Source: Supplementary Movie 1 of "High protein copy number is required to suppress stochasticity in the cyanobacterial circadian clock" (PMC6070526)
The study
The authors ask how the clock built from the proteins KaiA, KaiB and KaiC keeps time inside single bacterial cells. They follow a clock reporter in individual Synechococcus elongatus PCC 7942 cells, in wild type and in an engineered strain whose Kai protein levels can be set with inducers.

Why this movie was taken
It is the wild-type reference for the movies of the engineered strain (Movies 2-4). Cells carry native kai genes and express EYFP-SsrA, a yellow fluorescent protein, from the clock-controlled kaiBC promoter; yellow brightness reports clock-driven expression. Cells received two 12 h light/12 h dark cycles beforehand, then were filmed under an agar pad in constant light at 30 °C with a 100x objective. Single panel, fluorescence on black; a printed clock runs from 0 to 159 h, about one frame per hour. Scale bar 5 µm.

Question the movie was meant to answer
How does reporter brightness behave over time in individual wild-type cells in constant light, and how do cells in the same microcolony compare with each other?

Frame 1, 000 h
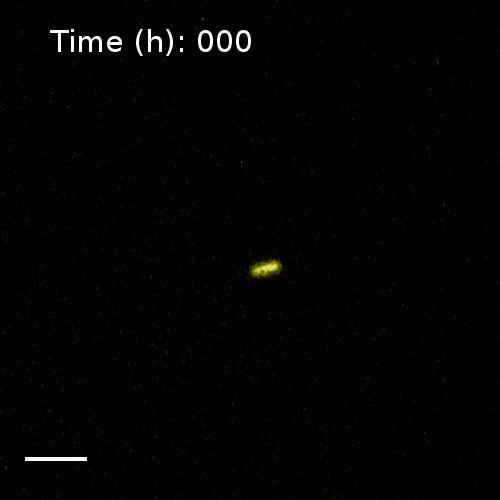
A single Synechococcus elongatus cell, the founder of the coming microcolony, carries a complete circadian clock in its cytoplasm. In earlier work, KaiA promotes KaiC autophosphorylation during subjective day; at night KaiB binds phosphorylated KaiC and sequesters KaiA, so KaiC dephosphorylates and the cycle restarts, roughly every 24 h. The output kinases SasA and CikA read KaiC's state and set phosphorylation of RpaA, which drives kaiBC transcription, feeding new KaiB and KaiC back into the loop. Here the same promoter makes EYFP-SsrA; the SsrA tag sends the protein to proteases, so brightness can fall as well as rise and should track recent promoter activity with some lag.

Two light/dark cycles set the phase; constant light now removes that cue, so any continuing rhythm must come from within. Division will test whether daughters inherit phase and stay together without an external signal.

At 0 h the cell is a short rod, about 2.5 µm long with no evident constriction, so it is probably early in its division cycle. EYFP fills it clearly above background, showing that the kaiBC promoter has been active recently. One frame cannot say whether expression is rising, peaking or falling.

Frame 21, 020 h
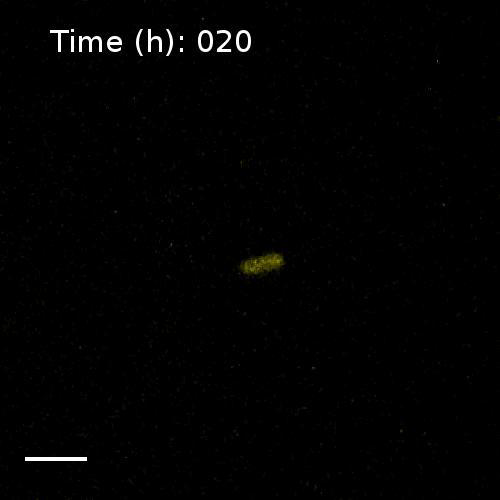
The founder cell has passed through the falling half of a reporter cycle under constant light and has just turned upward again. EYFP stays high to about 5 h, fades steadily from 7 h and is faintest at 17 h, having lost about 60% of its brightness. By 20 h it has recovered by about a quarter, so a new rise has begun. Falling RpaA phosphorylation, as the Kai oscillator moves through subjective night, probably lowers kaiBC promoter activity while proteases clear the SsrA-tagged protein. With reporter lag, the promoter itself probably turned down before brightness did.

The cell hardly grows for the first 10 h or so, perhaps while adapting to the pad, then elongates from about 2.5 to 3.5 µm without visibly dividing. Most of the fade therefore comes with little growth, and dilution by 17 h accounts for only about a quarter of the signal, so degradation outpacing synthesis probably explains the rest. Bleaching could add to the fading, but it cannot produce the upturn while the cell is still growing, which needs new synthesis. With the light unchanged, a fall followed by a turn suits an internal rhythm, though less than one full cycle cannot prove one.

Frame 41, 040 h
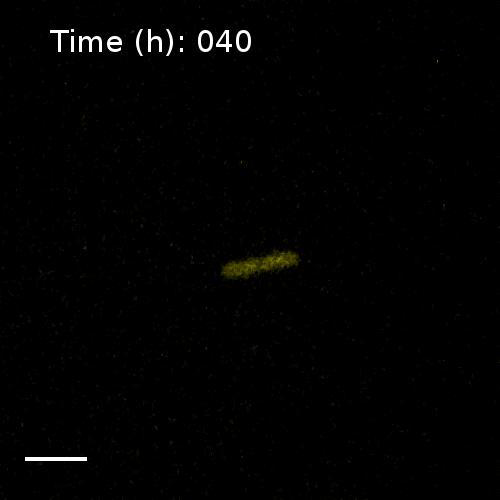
The founder's clock has driven a second round of kaiBC expression under constant light. EYFP keeps climbing from 20 h, is brightest around 27-30 h, then falls until the cell is dim again at 40 h. The previous high was at 0-3 h, so the spacing is roughly a day. The return to high brightness makes bleaching an unlikely main cause of the first decline. RpaA phosphorylation probably rose and fell again as the Kai proteins cycled.

The cell lengthens from about 3.6 to 6.4 µm, faster as it gets longer. EYFP therefore brightened despite dilution, which requires synthesis to outpace loss. After the peak, growth dilutes it by about a third; proteolysis with reduced synthesis probably accounts for the rest.

No separation is visible; a faint mid-cell dip at 40 h could be early constriction. The reporter cycle thus did not need a completed division.

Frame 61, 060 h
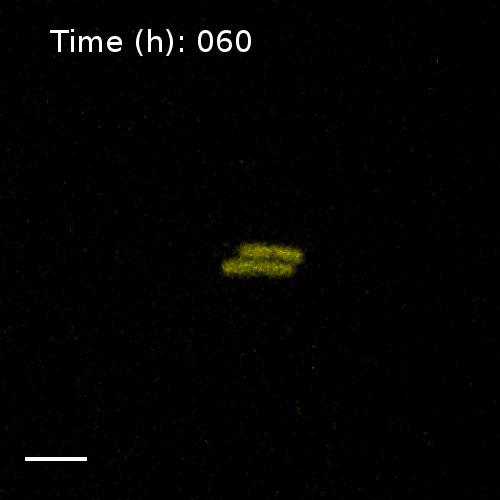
The founder has divided, and both daughters carry its clock through a third reporter peak. At 43 h a clear mid-cell gap splits the still-dim rod, supporting the earlier guess of early constriction; by 47 h two cells of about 4 µm lie offset and overlapping, already brightening. Both are brightest near 53 h and dimmer by 60 h, about a day after the 27-30 h peak.

The sisters show no clear lag between them. Each probably inherited a share of the mother's Kai proteins at the same phosphorylation phase, so septation split the oscillator without resetting it. Earlier work found little coupling between neighbouring cells, but touching sisters cannot exclude it here.

The daughters elongate to roughly 5.4 and 6 µm, sliding alongside each other, probably as growth pushes them under the agar. EYFP rose despite this growth, so synthesis increased; dilution after 53 h is only about a fifth, so reduced synthesis and proteolysis probably contribute to the fall.

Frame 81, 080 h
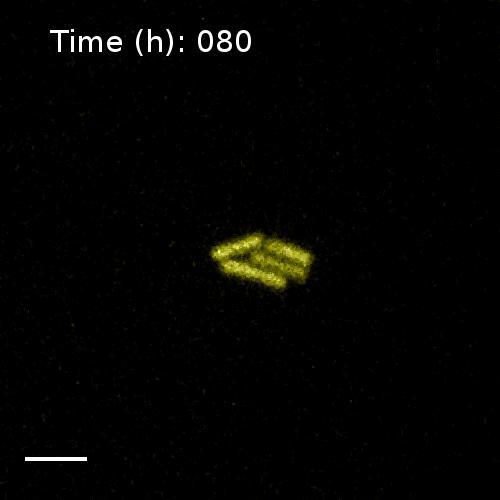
The clock has now passed through a second round of division and drives a fourth reporter peak in all four granddaughters. Both sisters continue to dim and show mid-cell gaps by 63 h; EYFP is faintest near 65 h, and by 67 h four short rods are distinguishable. All four brighten together from 67-68 h and are brightest around 77 h, with individual peaks within about an hour of each other and about a day after the 53 h peak. Synchrony now extends to cousins, as expected if each septation passes on Kai proteins at a shared phase, though contact still leaves weak coupling possible.

The granddaughters lengthen from about 3 to 4-5.5 µm while brightening, so kaiBC synthesis again outpaces dilution. At 80 h the inner cell looks dimmer than its neighbours; it may be turning down earlier, or lie slightly out of focus.

Both division rounds fell late in the reporter's fall or near its trough. In earlier single-cell work, wild-type cells divided less often in early subjective night (PMC6275512), but with roughly daily generations, two rounds cannot separate gating from coincidence.

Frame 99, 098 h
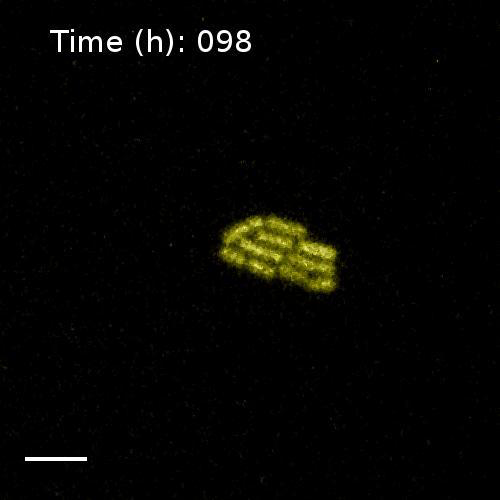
The clock carries the microcolony through its fourth reporter trough and into a fifth rise. EYFP fades in all four granddaughters from 80 h, is faintest around 89-90 h, then climbs clearly by 95 and 98 h. Earlier minima fell near 41 and 65 h, so roughly daily timing persists. RpaA phosphorylation probably dipped and is now recovering, renewing kaiBC transcription.

A third division round starts well before this trough. One outer rod splits by 83 h, only about 6 h after the peak, and an inner rod by about 85 h. The other outer rod reaches about 5.5 µm at 86 h; by 88-89 h its two halves lie at an angle, the outer one folded over its neighbours, probably as growth and contact pivoted the new daughter. The first pair then divides again by 93-95 h, while EYFP is already rising, giving four short rods in a row along one long edge and ten cells in all by 95 h. Such short cycles of 10-12 h fit earlier findings that cells born in subjective night divide sooner (PMC6275512), and they show that division is not confined to the trough.

All ten brighten together, so phase has survived another partitioning of Kai proteins. The edge row is dimmer than the rest on the rise, through a small delay or lower expression.

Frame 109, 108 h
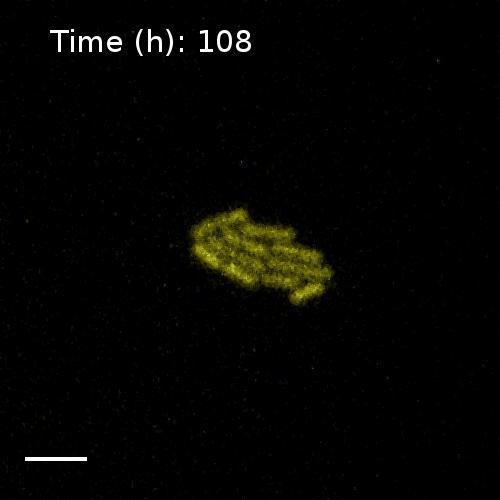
The clock completes the rise of its fifth reporter cycle and turns down across the whole microcolony. EYFP is brightest around 101-102 h, about a day after the 77 h peak, then falls by about 30% to 108 h. The microcolony expands by 10-15% during the fade, so dilution alone probably cannot explain it; falling RpaA-driven kaiBC transcription and continuing proteolysis likely contribute.

The cells still peak nearly together, but the row along one long edge runs late. Its rods were dimmer than the others on the rise, and now most of them, including the cell at the row's tip, stay brighter than the interior through 108 h. Higher expression alone would make them brighter on both flanks and poor focus dimmer on both. The reversal instead points to a delay of about 1.5 h, perhaps from noise in Kai protein levels or partitioning.

The tip cell is set off from its row-mate and swings outward between 101 and 103 h, probably pivoted by growing neighbours. The same ten cells are distinguishable from 98 to about 105 h, so no division is evident around the peak or in the first hours after it. Dips appear in inner rods only by 107-108 h, when EYFP is falling, which would suit reduced division in early subjective night.

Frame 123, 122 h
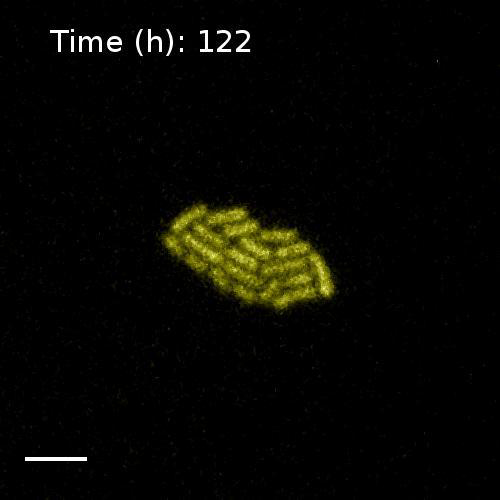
The Kai clock takes the whole microcolony through a fifth trough and into a sixth rise. EYFP is faintest around 114-115 h, roughly a day after the 89 h minimum, recovers slightly by 117 h and climbs steeply through 122 h. The cells keep growing as they brighten, so renewed kaiBC synthesis, probably driven by rising RpaA phosphorylation, again outpaces dilution and proteolysis.

The long edge that stayed bright at 108 h, tip cell included, has faded to its neighbours' level by about 115-116 h and is now the dim part of the microcolony: from 118 to 122 h its rods clearly lag behind the interior. Late on the fall and late again on the following rise, these cells carry a real phase delay into a second cycle rather than simply making more reporter.

About 18-20 rods, mostly 2-4 µm long, are now distinguishable, roughly double the count at 103 h. The divisions are spread out: the outer rod at one end splits by about 110 h, during the fall, whereas rods of the late edge file separate only around 118-120 h, on the rise. Many septa at the trough remain hidden, so gating cannot be tested. Between 115 and 120 h, a cell at the end of the rows turns across their ends, probably pushed by their growth.

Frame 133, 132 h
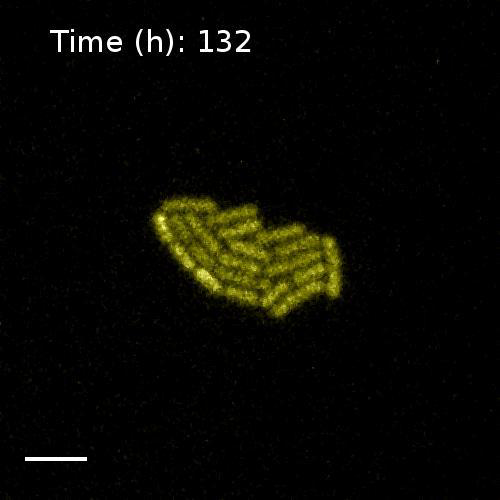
The Kai clock takes the microcolony over its sixth reporter peak, with the late edge again about 2 h behind. Most cells are brightest around 125-127 h, about a day after the 100-103 h peak, then fade by 132 h, probably as RpaA-driven kaiBC transcription drops and proteolysis and growth remove EYFP.

The file of cells along one long edge, dimmer than the interior at 122 h, brightens through 128-130 h and stands out at 132 h while its neighbours fade. The opposite edge peaks with the interior, so lying at the margin does not itself cause a delay. The same edge lagged by a similar amount in the previous cycle, and steady focus through the fall makes a focus shift an unlikely cause. Noise in Kai protein levels or partitioning may have shifted the phase of an ancestor of these cells, though their descent is not followed cell by cell; contact with neighbours evidently has not erased the lag in a day.

The cell lying across the row ends lengthens from about 3.5 to 5 µm and shows a faint mid-cell dip at 132 h, possibly early constriction.

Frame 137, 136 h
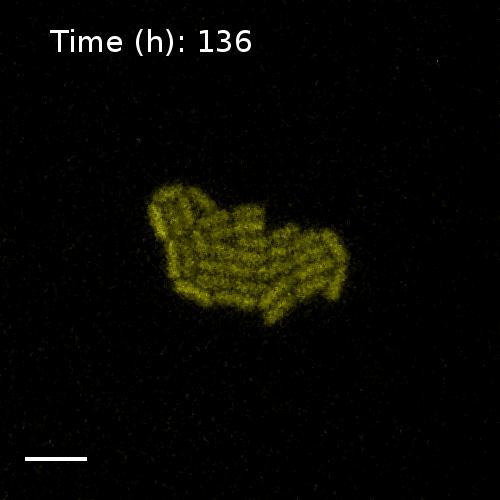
The Kai clocks are now moving down together from the sixth peak, and the late edge file has joined the decline. Its cells are still the brightest at 132 h but dim steadily through 136 h without quite losing their excess over the interior. After the slow rise of the same file, a turn-down about 2 h behind its neighbours supports a modest phase delay. The microcolony's area grows by about 15-19% in these 4 h while brightness falls by about a quarter, so dilution may account for roughly half of the fade; reduced RpaA-driven kaiBC transcription and proteolysis of EYFP-SsrA likely do the rest.

Growth and division continue as expression falls. The rod capping one end bows outward and splits by 133 h, and the group beneath it starts to swing out from the colony. At the other end, the cell across the row ends shows a clear mid-cell notch by 134 h and its halves then sit at an angle, supporting the earlier guess of constriction. Both divisions come about 7-8 h after the peak. The edge file bends at the junctions between its cells, probably as interior rods elongate and push outward.

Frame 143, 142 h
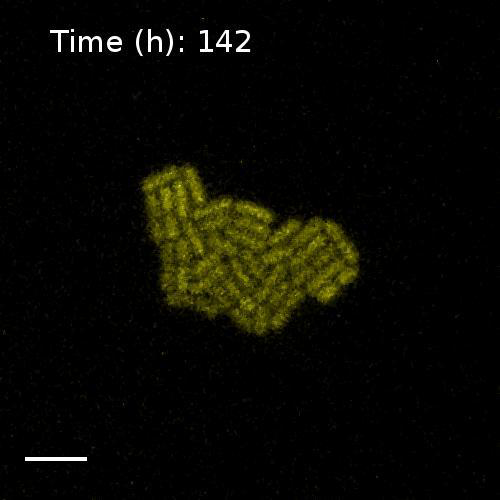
The Kai clocks pass through a sixth reporter trough and turn into a seventh rise. EYFP is faintest around 138-139 h, about a day after the 113-115 h minimum, then recovers and climbs clearly by 142 h while the microcolony still expands. RpaA phosphorylation is probably rising again, so kaiBC synthesis outpaces dilution and proteolysis.

The edge file keeps a slight excess until about 138 h, then matches its neighbours. At 142 h its lower part looks dimmer than the cells at both ends of the microcolony, so the delay may be carrying into this cycle. Crowding makes individual cells hard to follow, and the next peak would be a better test.

Growth also reorganises the packing. The long interior rows break up from about 139 h into short rods at steep angles, probably because dividing, elongating cells compress the rows until they buckle at cell junctions. New septa are likely, but dim, blurred boundaries prevent a firm count.

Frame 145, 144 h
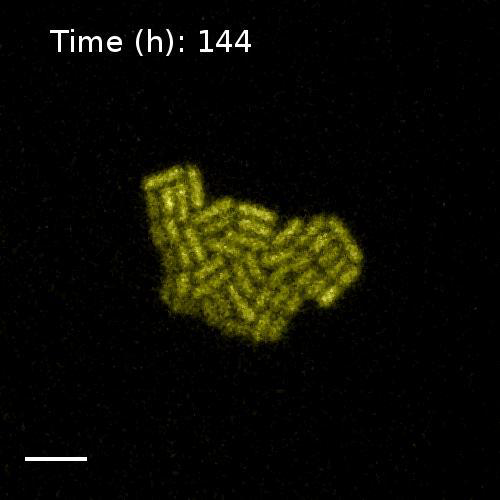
The Kai clocks are driving the steep part of the seventh reporter rise. EYFP brightens at both 143 and 144 h in nearly all cells, by about a quarter overall, while the microcolony's area grows by 7-9%, so kaiBC synthesis, probably under rising RpaA phosphorylation, clearly exceeds dilution and proteolysis. The same phase of the previous cycle came near 120 h, so the roughly daily period still holds on the sixth day of constant light.

The rise is not uniform. Cells at both ends and in much of the interior brighten most, while those along one long edge, probably including descendants of the late file, lag. That fits a phase delay inherited through division, but these cells are also blurred, so tilt or focus could dim them.

Brighter cytoplasm now reveals about three dozen rods, mostly 2.5-3.5 µm long. This is roughly double the 122 h count and supports the suspected new septa, completed by now but not precisely timed.

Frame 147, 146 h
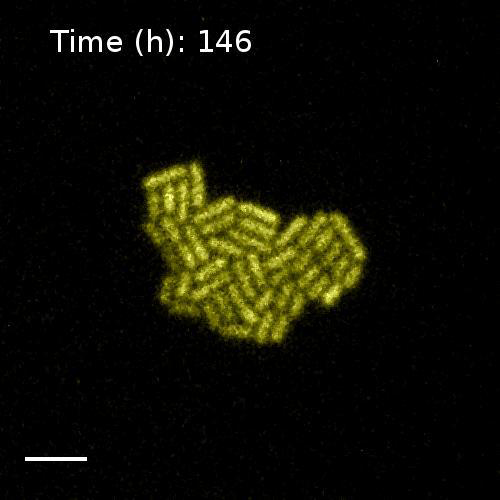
The Kai clocks keep pushing the seventh reporter rise toward its peak. EYFP brightens at both 145 and 146 h across most of the microcolony, by about a fifth, while its area grows by 5-7%, so kaiBC synthesis still outpaces proteolysis and dilution. Sharper cell boundaries suggest that better focus adds a little to the gain. No cells have clearly turned down, so the peak has not yet been passed.

The lagging edge is now less uniform. The short rods at its far end, dim at 144 h, nearly match the interior by 146 h, while other cells along it brighten but stay dimmer. All are therefore rising, which fits a spread of a few hours in phase better than an opposed rhythm, though lower expression or residual tilt could contribute.

Packing changes little. In the block at one end, an outer rod extends past its neighbour and shows a faint mid-cell dip, possibly early constriction. If so, division would be under way during the rise rather than at the trough.

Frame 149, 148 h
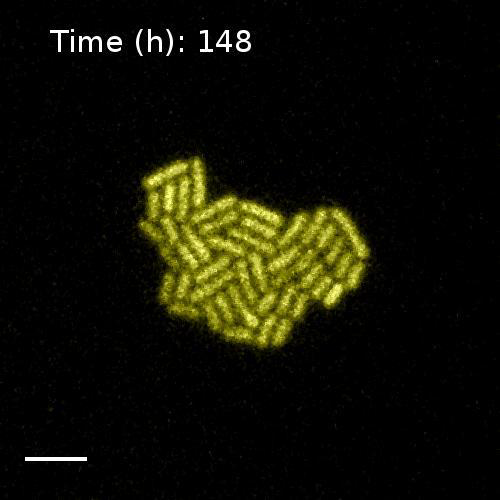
The Kai clocks bring the seventh reporter cycle close to its peak. EYFP gains about a tenth by 148 h, with sharper focus contributing to the 148 h gain, while the microcolony's area grows by 7-9%. kaiBC synthesis therefore still exceeds proteolysis and dilution. No cell clearly turns down, as expected if the peak falls a day after 125-127 h.

The late edge keeps rising but remains the dimmest region, consistent with a modest delay, although lower expression or tilt could still contribute. Conversely, one short rod of about 2 µm at the opposite end is the brightest cell throughout. Its clock may run slightly ahead, or it may simply express more reporter; whether it dims first should help distinguish these.

Sharper boundaries reveal roughly four dozen rods, so the 144 h count probably missed blurred cells, rather than a burst of division having occurred since. The faint dip in the end block's outer rod has not deepened, leaving constriction unsupported.

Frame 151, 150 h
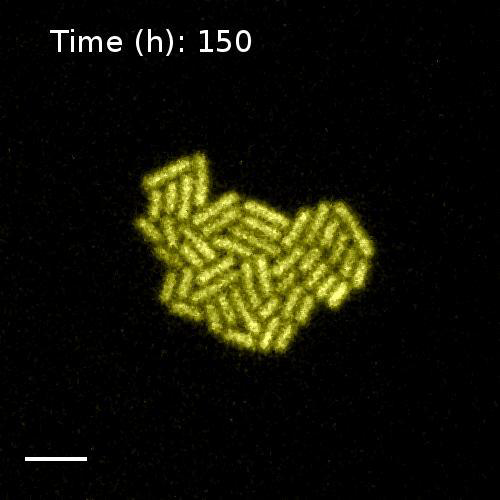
The Kai clocks lift the microcolony to the top of its seventh reporter rise. Interior EYFP still gains 7-9% from 148 to 150 h while the outline spreads by about 6-7%, so kaiBC synthesis continues to exceed loss to growth and proteolysis, though by less each hour. The peak is close, about a day after the one at 125-127 h, but no general decline yet marks it.

Rods along the late edge gain faster, by nearly a fifth, and several nearly match the interior by 150 h. Rising steeply while their neighbours level off supports a delay of about 2 h, since focus is no sharper at 150 than at 148 h; a few cells beside them remain dim. At the opposite end, the brightest short rod keeps rising with the rest and has not dimmed first, so higher expression now seems likelier than an advanced clock.

That rod lengthens slightly, and a file next to the end block kinks between cells, probably because growing neighbours compress it.

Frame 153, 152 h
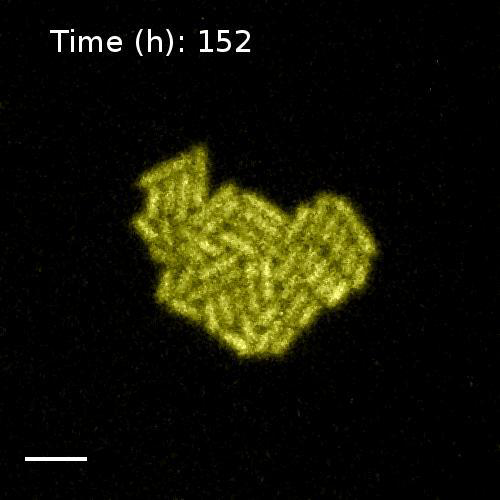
The Kai clocks still hold the microcolony near its seventh reporter maximum, with no general turn-down yet. At 151 h most rods are about as bright as at 150 h, although a few look slightly dimmer, while the outline widens by a few percent. kaiBC synthesis therefore probably still roughly balances proteolysis and growth. By 152 h the rods look fainter, but the dark gaps between them fill with signal across the whole microcolony at once. That indicates lost focus, so the softening cannot be read as falling RpaA-driven transcription.

Some rods along the lower edge stay among the brighter cells at 152 h, which would fit a late peak there, but uneven focus could produce the same contrast. The brightest short rod also keeps its lead, again favouring higher expression over an advanced clock.

Rod positions and angles hardly change through 151 h. Blurred boundaries at 152 h leave any new septa unresolved.

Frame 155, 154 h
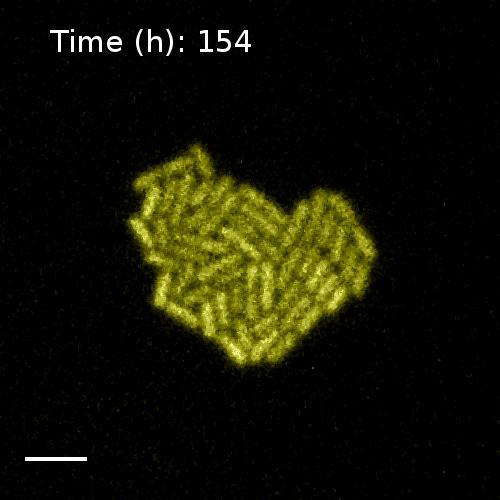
The Kai clocks now appear to be taking the microcolony past its seventh reporter maximum. At 153 h, sharp focus shows the end block and much of the interior are dimmer than the rods along the lower, late edge. By 154 h the interior fades further while those edge rods stay bright. Some blur returns at 154 h, so the size of the fade is uncertain, but the order suits an early decline of kaiBC transcription in most cells and a delay of a few hours along that edge. The brightest short rod at the far end no longer clearly outshines the edge rods.

Growth abruptly repacks the end block. The cleft between it and the central rods persists at 153 h and has closed by 154 h, probably as accumulated growth pressure made the cells slip together. The outer rod's protruding tip now tilts at an angle. A new joint at its earlier mid-cell dip is possible, which reopens the constriction idea, though blur hides any septum.

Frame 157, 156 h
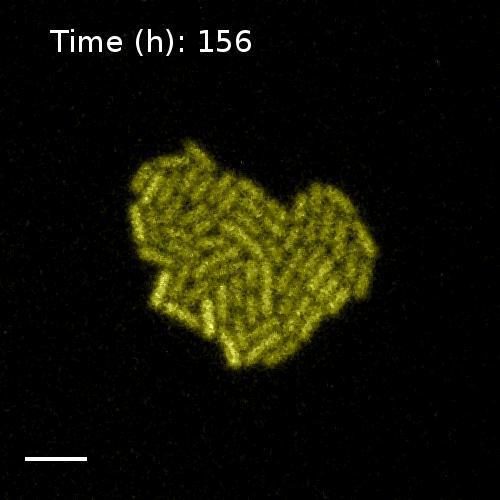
The Kai clocks are now clearly carrying most of the microcolony down from its seventh maximum. Interior and end-block rods are dimmer at 156 h than at 154 h, even though focus, lost at 155 h, has partly returned, so blur cannot explain the fade. The outline spreads by only about 5%. Falling RpaA-driven kaiBC transcription, with continued proteolysis of EYFP-SsrA, therefore probably accounts for most of the loss.

The late edge now splits. Rods along one flank fade with the interior, while several along the other stay bright, clearest in one at the corner and one beside a small notch. These two were among the dimmer cells on the rise at 145-146 h and reach their own maxima only around 154-156 h, some 4-5 h behind the interior. Higher expression alone would not make them dim first and bright later, so they probably carry the longest delay.

Growth keeps shifting the packing. The end block's corner rounds off as its rim rods slide into line, and the notch opens between two bright edge rods. The protruding tip now resembles a separate short rod of about 2.5 µm, which favours division there, although no septum is resolved.

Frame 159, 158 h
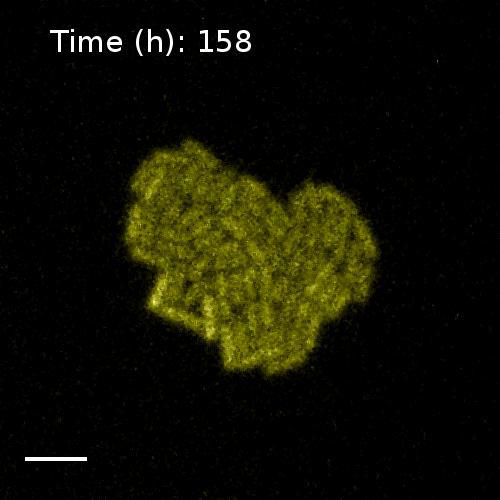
The Kai clocks keep taking the microcolony down from its seventh maximum. At 157 h, with rods still resolved, most of the interior is slightly dimmer than at 156 h while the outline barely spreads, so reduced RpaA-driven kaiBC transcription and continuing proteolysis of EYFP-SsrA probably outweigh dilution. The further softening at 158 h is largely lost focus and cannot be read as a faster fall.

The scattered late rods now separate. The one at the lower tip fades through 157 h and approaches its neighbours by 158 h, as a delayed clock would. Two others, at the corner and beside the notch, remain the brightest, but both have started down by 157-158 h. Having been dim when the interior rose, they probably lag longer rather than simply express more reporter. The film is too near its end to show their trough.

Growth still drives repacking: rods on the flank beside the lower tip swing to a steeper angle by 157 h, and an indentation opens there by 158 h, probably as neighbours elongate and push the lower block outward.

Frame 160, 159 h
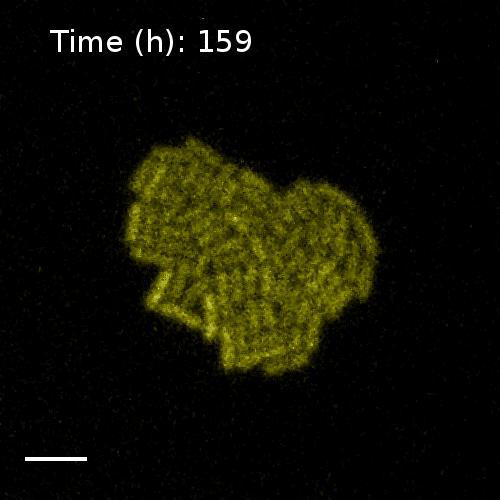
The Kai clocks are still taking the microcolony down from its seventh maximum as the film ends. Most rods are dimmer at 159 h than at 158 h although their boundaries are partly sharper again, so lost focus cannot explain the fade. The outline barely changes in this hour, leaving little room for dilution; lower RpaA-driven kaiBC transcription and proteolysis of EYFP-SsrA probably account for it.

The rods at the corner and beside the notch remain brightest but are also dimming. They follow the same course as their neighbours 4-5 h later, as a delayed clock would, although no trough is filmed for them.

Seven reporter maxima, from 0-3 h to about 150 h, and six minima give a period of about 24.4 h without a light cue, and the last maximum is at least as bright as the first. One founder's rhythm has passed through repeated divisions to dozens of descendants, which differ by only a few hours. That suits a robust oscillator in each cell, inherited at a shared phase, though cells in contact cannot rule out weak coupling.

